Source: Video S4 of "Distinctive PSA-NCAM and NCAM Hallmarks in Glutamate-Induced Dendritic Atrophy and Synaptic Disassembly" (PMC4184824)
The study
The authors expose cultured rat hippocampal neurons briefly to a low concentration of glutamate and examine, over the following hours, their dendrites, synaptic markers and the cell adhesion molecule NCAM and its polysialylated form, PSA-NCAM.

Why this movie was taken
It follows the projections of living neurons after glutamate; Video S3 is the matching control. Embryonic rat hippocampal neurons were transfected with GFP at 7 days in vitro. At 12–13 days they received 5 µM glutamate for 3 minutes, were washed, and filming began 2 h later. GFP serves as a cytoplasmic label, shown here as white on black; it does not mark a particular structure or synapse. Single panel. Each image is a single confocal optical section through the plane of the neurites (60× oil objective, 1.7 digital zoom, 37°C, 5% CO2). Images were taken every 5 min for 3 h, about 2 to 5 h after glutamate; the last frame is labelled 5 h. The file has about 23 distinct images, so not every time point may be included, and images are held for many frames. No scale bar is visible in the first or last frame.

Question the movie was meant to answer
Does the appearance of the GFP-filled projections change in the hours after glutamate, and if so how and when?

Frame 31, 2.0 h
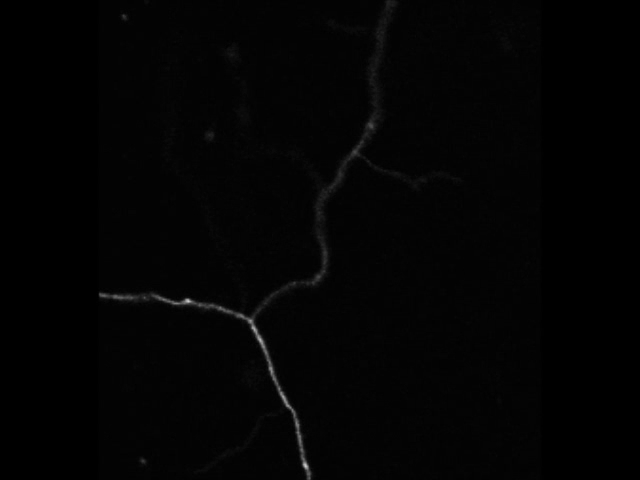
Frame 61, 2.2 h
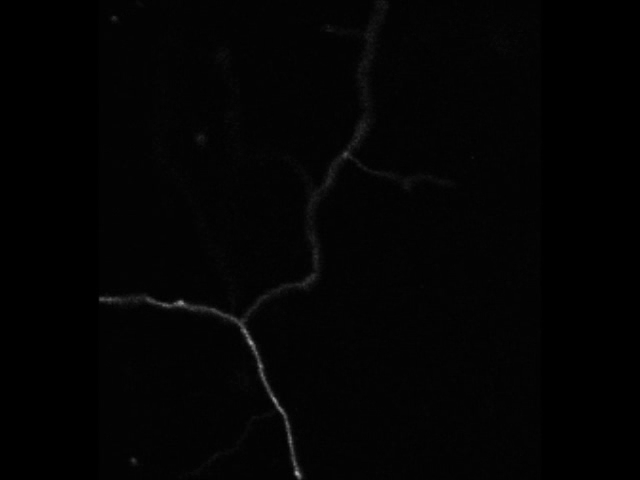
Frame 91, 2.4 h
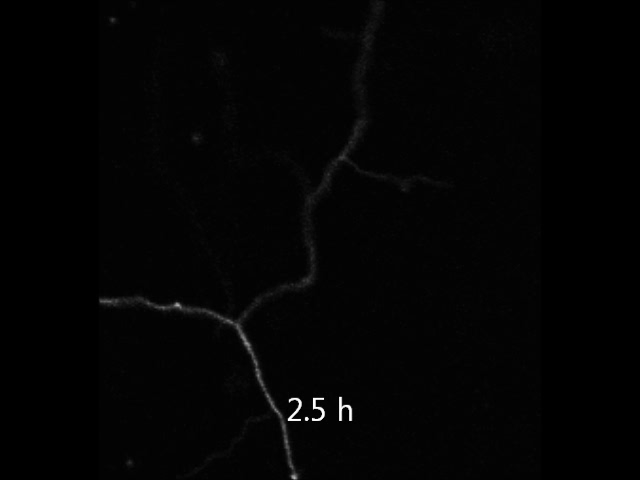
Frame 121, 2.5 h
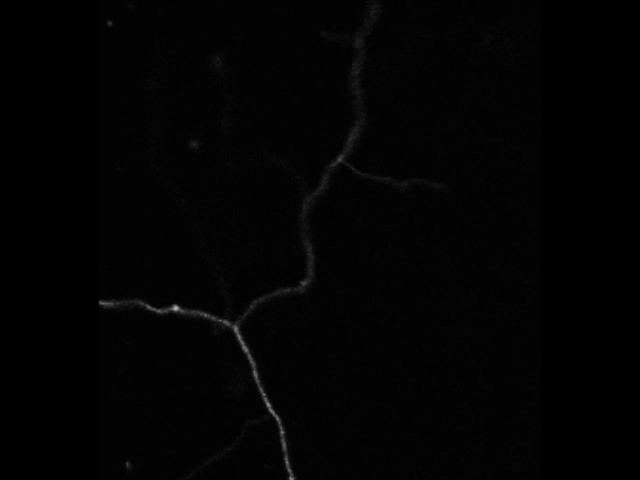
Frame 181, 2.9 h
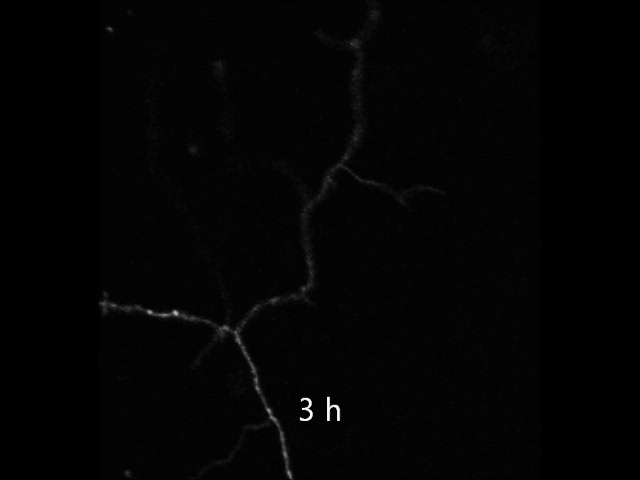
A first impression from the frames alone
Long silent period, then near-synchronous beading in one 10-minute step. Frames: shafts stay continuous and mostly smooth from 2.0 to nearly 3 h, become slightly uneven by the 3 h mark, are beaded across the arbor at the next image and form clear chains by about 3.3 h. Inference: synchrony over shafts of different width and brightness suggests a cell-wide threshold, such as delayed calcium deregulation, energy failure, protease activation or microtubule loss, rather than independent local damage. The glutamate had been washed out about 3 h earlier, so the delay must be held by the cell or its network.

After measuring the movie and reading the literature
Neuron branches bead together after a delay
In one glutamate-treated neuron, four connected stretches of a thin branch system stayed mostly smooth until about 3 h and then broke into beads over roughly the same half hour, after small side protrusions had come into view.

The missing tests matter most. The movie follows one treated GFP neuron, from 2 h onwards, without any signal for calcium, energy, proteolysis or microtubules and without an unlit treated field. It can show when the shape changes, but not why.

What it shows is a thin, branched neurite lying well away from the cell body. It could be axon or dendrite. The 19 images are ten minutes apart. In 4 of 4 main stretches the GFP profile is mostly even until 2.83 h, starts to break up at 3.00-3.33 h, and by 3.5 h is 2.7 to 4.6 times more uneven than before. Ten of 12 non-overlapping windows reach half their rise between 3.1 and 3.5 h. One control shaft, traced in the same way, stays even throughout despite focus changes. Drift, saturation and simple bleaching do not explain it.

Several measurements go against the original wording. Windows begin over three successive images, so this is not one step. The left arm creeps upward before 3 h, takes its largest step at 4.17 h, and its half-rise depends on analysis settings. The thin side branch is weak and late. The delay is also not visibly silent: a protrusion beside the junction, unseen until 2.33 h, is clear at 2.83 h and long at 3.0 h, and a spike and a fork appear. These may not be meaningful precursors, because in the control thin processes also come and go with focus.

A cell-wide threshold is not established. The stretches are connected and share one small field. In the paper's overview another neurite, apparently of the same cell, is already beaded while this territory is smooth. In the treated dye-filled movie, none of three branches shows a sudden step, though these are stouter dendrites with another dye. Onset one hour into filming leaves light as a contributor.

I favour delayed, treatment-linked beading of one neurite territory, at about 70%; this is inference. The paper already dates the discontinuity to 3.5 h and prints smooth frames at 3 h. Beading over hours and delayed calcium collapse are known elsewhere, as is beading within minutes at higher drive. The addition is modest: a per-stretch measure of timing in one cell and a weak lead on protrusions. It is a new case of a known kind. Filming many treated cells from the wash, with unlit treated fields and focal stacks, would settle whether the delay is shared and whether protrusions come first.

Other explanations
1. Light damage, alone or added to glutamate. For: onset is about 1 h into filming; laser dose unreported; treated shafts are brighter. Against: 1 of 1 GFP control shafts filmed at the same interval stays smooth. About 20%. Test not possible here.
2. Focus change revealing beads already there. For: single optical section and soft shafts at 2.2-2.8 h. Against: control width moves 4.8-6.9 px with index steady; treated beads enlarge for two hours. Below 5% for beading, but a serious rival for the protrusions, because thin processes in the control also sharpen and fade with focus.
3. Independent local damage that coincides. For: onsets spread over three images and two of 12 windows are late. Against: 10 of 12 half-rises in 0.4 h. About 5%.
4. A front travelling faster than sampling can show. Not excluded; no ordered direction by thirds. It is a form of the best explanation, not a separate cause.
5. Pearling of a thin tube that has lost internal support. Compatible with the best explanation; untested.

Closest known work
Nearest opened: the source itself, PMC4184824, with the same movie and discontinuity dated to 3.5 h. Left as new: onset timing per stretch (1 cell) and the visible protrusions beforehand.
PMC3893530 (opened by passages): kainate on the cell-body side; some beading at 1 h, extensive axonal beading by 6 h, fragments by 16 h, reduced by taxol. Same hours-scale neurite beading; differs in chronic exposure, cortical cells and fixed time points.
PMC9313431 (opened by passages): delayed calcium collapse, stochastic per neuron, even after receptor block. Same held delay; differs in dose and readout.
PMC11816953 (opened by passages): EGFP rat hippocampal neurons, DIV 13, bead about 4 min into 30 µM NMDA. Same culture type and label; immediate.
PMC12502544 (opened by passages): beading in slices after brief NMDA; discusses adult reports of delayed, progressive proximal beading. Differs in preparation.
PMC4547083 (opened by passages): dendritic ATP falls faster under NMDA; no beading time course.
PMC6282003 (opened for a term search, no match); PMC8973397 (abstract only).

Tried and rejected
One-step transition: rejected. Exact 3-min synchrony: weakened, since the left arm's half-rise depends on settings. Simple bleaching or saturation: rejected as cause. Focus as cause of beading: rejected with the control. Visibly silent delay: rejected, with focus as a caveat. Discarded protrusion measures: a box and a wedge with jittering anchors; the aligned region is near noise at 2.5 and 2.67 h, so those times rest on the images. Direction of spread: no consistent order. Searches for the same delay after a brief low dose found no exact match in open-access abstracts.

